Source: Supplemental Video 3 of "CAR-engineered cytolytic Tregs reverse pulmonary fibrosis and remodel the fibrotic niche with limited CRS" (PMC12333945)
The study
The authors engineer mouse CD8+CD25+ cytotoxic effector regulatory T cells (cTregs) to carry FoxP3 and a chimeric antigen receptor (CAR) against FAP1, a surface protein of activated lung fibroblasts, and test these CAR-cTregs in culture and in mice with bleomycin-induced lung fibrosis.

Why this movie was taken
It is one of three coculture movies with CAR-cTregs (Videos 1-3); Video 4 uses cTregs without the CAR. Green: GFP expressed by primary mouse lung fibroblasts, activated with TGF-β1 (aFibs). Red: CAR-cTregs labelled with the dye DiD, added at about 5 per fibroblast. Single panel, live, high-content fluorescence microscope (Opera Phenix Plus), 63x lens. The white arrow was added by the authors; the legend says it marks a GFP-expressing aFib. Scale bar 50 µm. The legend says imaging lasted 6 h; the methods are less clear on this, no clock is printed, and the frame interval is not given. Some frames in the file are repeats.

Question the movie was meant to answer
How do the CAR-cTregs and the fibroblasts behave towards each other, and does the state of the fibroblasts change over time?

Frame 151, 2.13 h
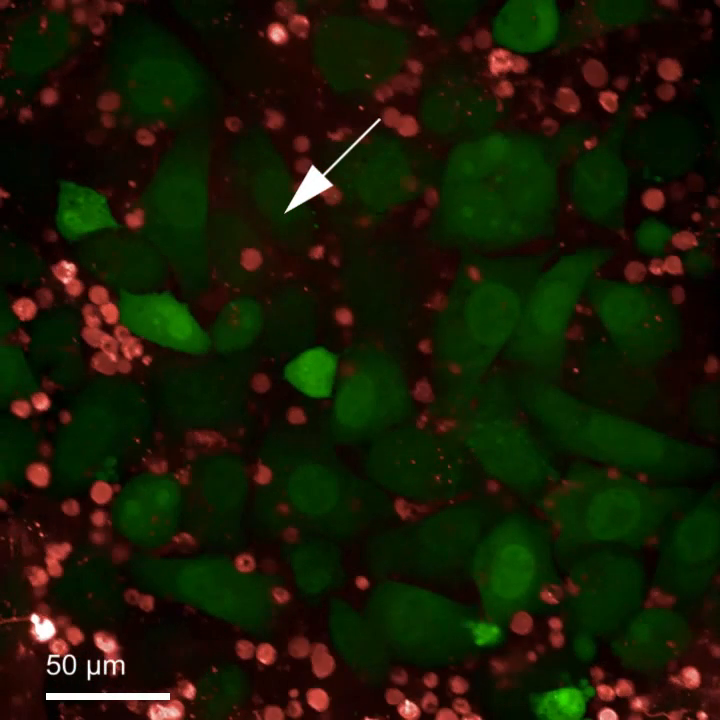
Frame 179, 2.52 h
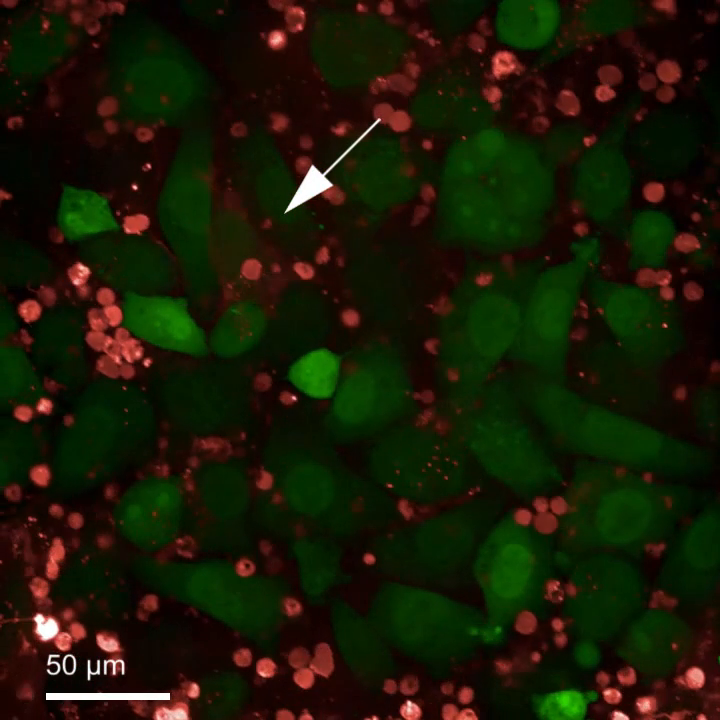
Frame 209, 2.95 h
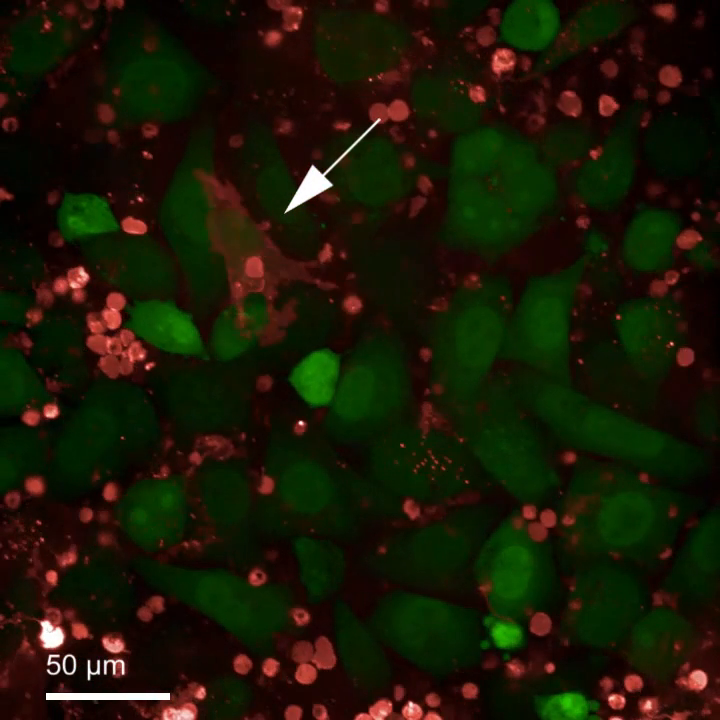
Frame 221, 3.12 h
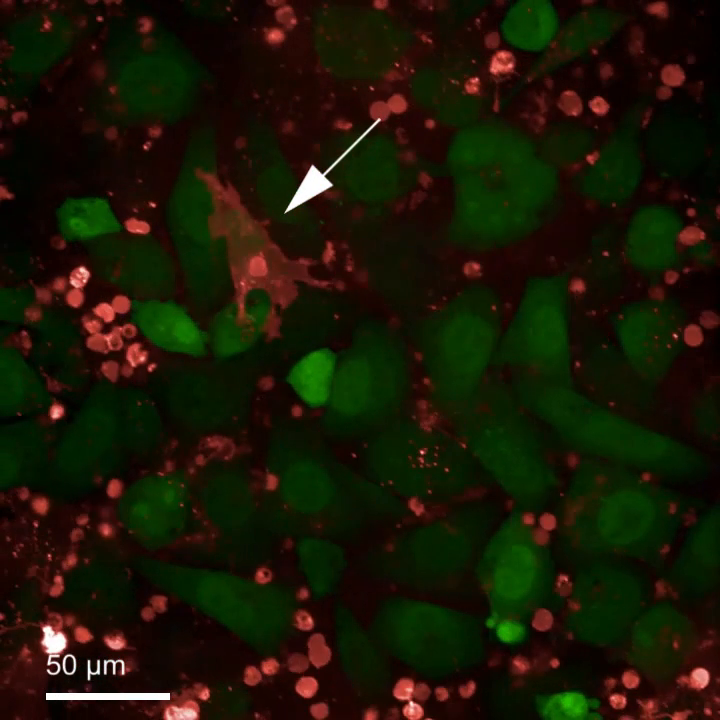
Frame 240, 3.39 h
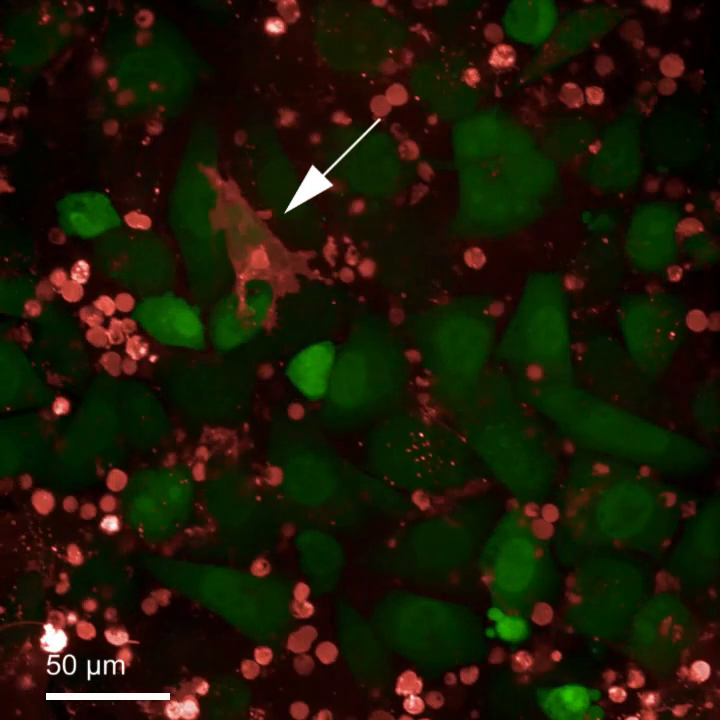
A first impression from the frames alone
One spread fibroblast becomes DiD-positive throughout, in a switch-like way, while other fibroblasts only gain specks. Seen: a faint DiD patch at 2.13 h becomes a haze by 2.40-2.52 h and fills the whole flat body and its branched processes by about 2.9 h. The nucleus is spared at first. Other fibroblasts in the same medium carry at most discrete DiD specks, with few or no intermediates. Known: DiD is a lipophilic membrane dye. Inference: a threshold event in this one cell fits better than gradual dye exposure of all cells. Candidates are fusion with a T cell, lipid scrambling or permeabilisation that opens inner membranes to dye, or bulk lipid transfer at a synapse. The later contraction without fragmentation could mean injury or a changed adhesive state. Arrowed cells in the companion movies behave alike, and one CAR-less control cell does too, so the event recurs but is not strictly CAR-dependent. The cell's identity (fibroblast or contaminating phagocyte) rests only on its shape and weak GFP.

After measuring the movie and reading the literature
T-cell dye floods a few single fibroblasts
In each of four movies, one fibroblast that I could follow took up the membrane dye of the added T cells over its whole body within about 10 minutes to an hour or more, including in the single movie whose T cells lack the targeting receptor; the cause is untested.

The cause cannot be tested here: there is no death marker, no second T-cell label, no identity stain and no free-dye control. What can be tested is whether fibroblasts fill with T-cell dye, how fast, and where.

They do. I followed 4 clear cells in 4 movies, one each. In the main movie a thin, weakly green fibroblast rises from red 18 to 87 between frames 166 and 236 and continues to the end; 41 of 42 other-or-same-field regions stay at 25 or below, against 145 for this cell. The first reader's onset at 2.13 h is a film seen between cells throughout; the real rise starts at 2.3-2.45 h and is a ramp of an hour or more. The other three cells are more abrupt, filling within one to three acquisitions. A slow neighbour in Video 2 shows that intermediates exist. Video 4 uses T cells without the CAR and also has one filled cell, so the event does not strictly need the CAR; one such field says nothing about rate.

Is it fusion with the T cell sitting on the main fibroblast? The evidence is mixed. The T cell's red above its surroundings falls by about a quarter while other T cells do not dim, which fits some direct transfer. But distant parts of the fibroblast rise no later than parts beside the T cell, and in one plane the fibroblast ends with far more dye than one T cell holds. T cells also rest for long periods on many green cells that do not fill, although that tracker missed the known case. Contact at onset is clear in 2 of 4 events.

Membrane injury or remodelling that opens one cell to nearby dye is my best guess (40%), ahead of lipid mixing (30%). Green is roughly kept in 2 cells and falls in 2. The Video 2 cell sends out new lamellae afterwards, so filling does not equal lysis; the main cell contracts and blebs.

The authors arrow such cells as contact-induced apoptosis. Figures 2, 3 and S16 measure activation, killing and counts, and plot neither the movies nor dye. CAR-T membrane transfer to targets is published (PMC10749292), as is movement of a related dye (DiI) to unlabelled cells (PMC10353338). What remains is a small addition: time courses of whole-cell filling in four fibroblasts, one of them without a CAR, and a caution against reading red filling alone as death.

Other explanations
1. Contact-dependent lipid mixing (hemifusion, fusion, bulk transfer at a synapse), about 30%. For: T cell on the main cell about 70 min before the rise; T cells bunched on the Video 2 cell at onset (2 of 4 events with contact clearly seen; Video 1 has T cells and debris at its edge, Video 4 is at the image border); docked T cell loses about a quarter of its local excess red; green kept and lamellae moving in Video 2. Against: no outward front, single-plane dye budget too large for one donor, and long contact alone is not enough: 31 T-cell tracks over green cells lasted 5 or more acquisitions in Videos 1, 2 and 4 (5, 14, 12), far more than the filled cells. That tracker scored 0 in the main movie, missing the known docked T cell because its host is too dim, so it failed its positive control and only describes bright-green cells. GFP entry into the T cell could not be tested because DiD bleeds into displayed green.
2. Engulfed T cells or debris, or a contaminating phagocyte, about 18%. For: the isolation passage gives straining and plating, no CD45 depletion; identity rests on shape and weak GFP. Against: sheet-like, not punctate, from the start.
3. Focus change or a labelled cell moving into view, about 8%. For: focus drifts, and green rises at this spot 11 to 30 over f106-166 before the dye. Against: the footprint brightens for hours; the Video 1 cell is in place before and after.
4. Even passive uptake by all cells, about 4%. For: red film and the slow Video 2 neighbour. Against: 41 of 42 regions in the main field stay at 25 or below.
5. A strictly CAR-dependent event: contradicted by 1 event in 1 CAR-less field.

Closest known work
Nearest, passages opened: PMC10749292. Dye-labelled CAR-T membrane and CAR move to tumour cells (confocal, live imaging, flow), leaving targets partly stained. Same: donor type, membrane dye, adherent target. Differs: tumour targets and a CAR-trogocytosis reading; the passages do not describe abrupt filling or a CAR-less event. What is left as new: time courses of whole-cell filling in 4 fibroblasts, 1 of them with CAR-less cells.
Passages opened: PMC10353338, DiI transfers to unlabelled cells and persists in dead cells, so a dye-only readout misleads. PMC8699393, DiD from fibroblasts to SAOS-2 cells, uneven and typically punctate, opposite direction.
Seen only as search openings: PMC8151334 (trogocytosis review), PMC4717186 (Env fusion), PMC5699187 (dye confounds).

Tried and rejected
My first statement that the docked T cell does not dim was wrong: its raw peak rises because the cell beneath brightens, but its excess over the surroundings falls by about a quarter. 'Turns square' is weakened to a modest shape change. Grey opening for diffuse regions also finds T-cell clusters and the dye-rich lower edge, and its printout was cut off; not used for counts. Dwell-time tracker failed its positive control in the main movie. Mask area before f196 is only T cell and fragments. Fixed points on moving cells are unreliable late in Videos 1 and 2. Green correction (factor about 0.30) is too rough for small changes. Searches for T-cell/target hemifusion gave no direct match.

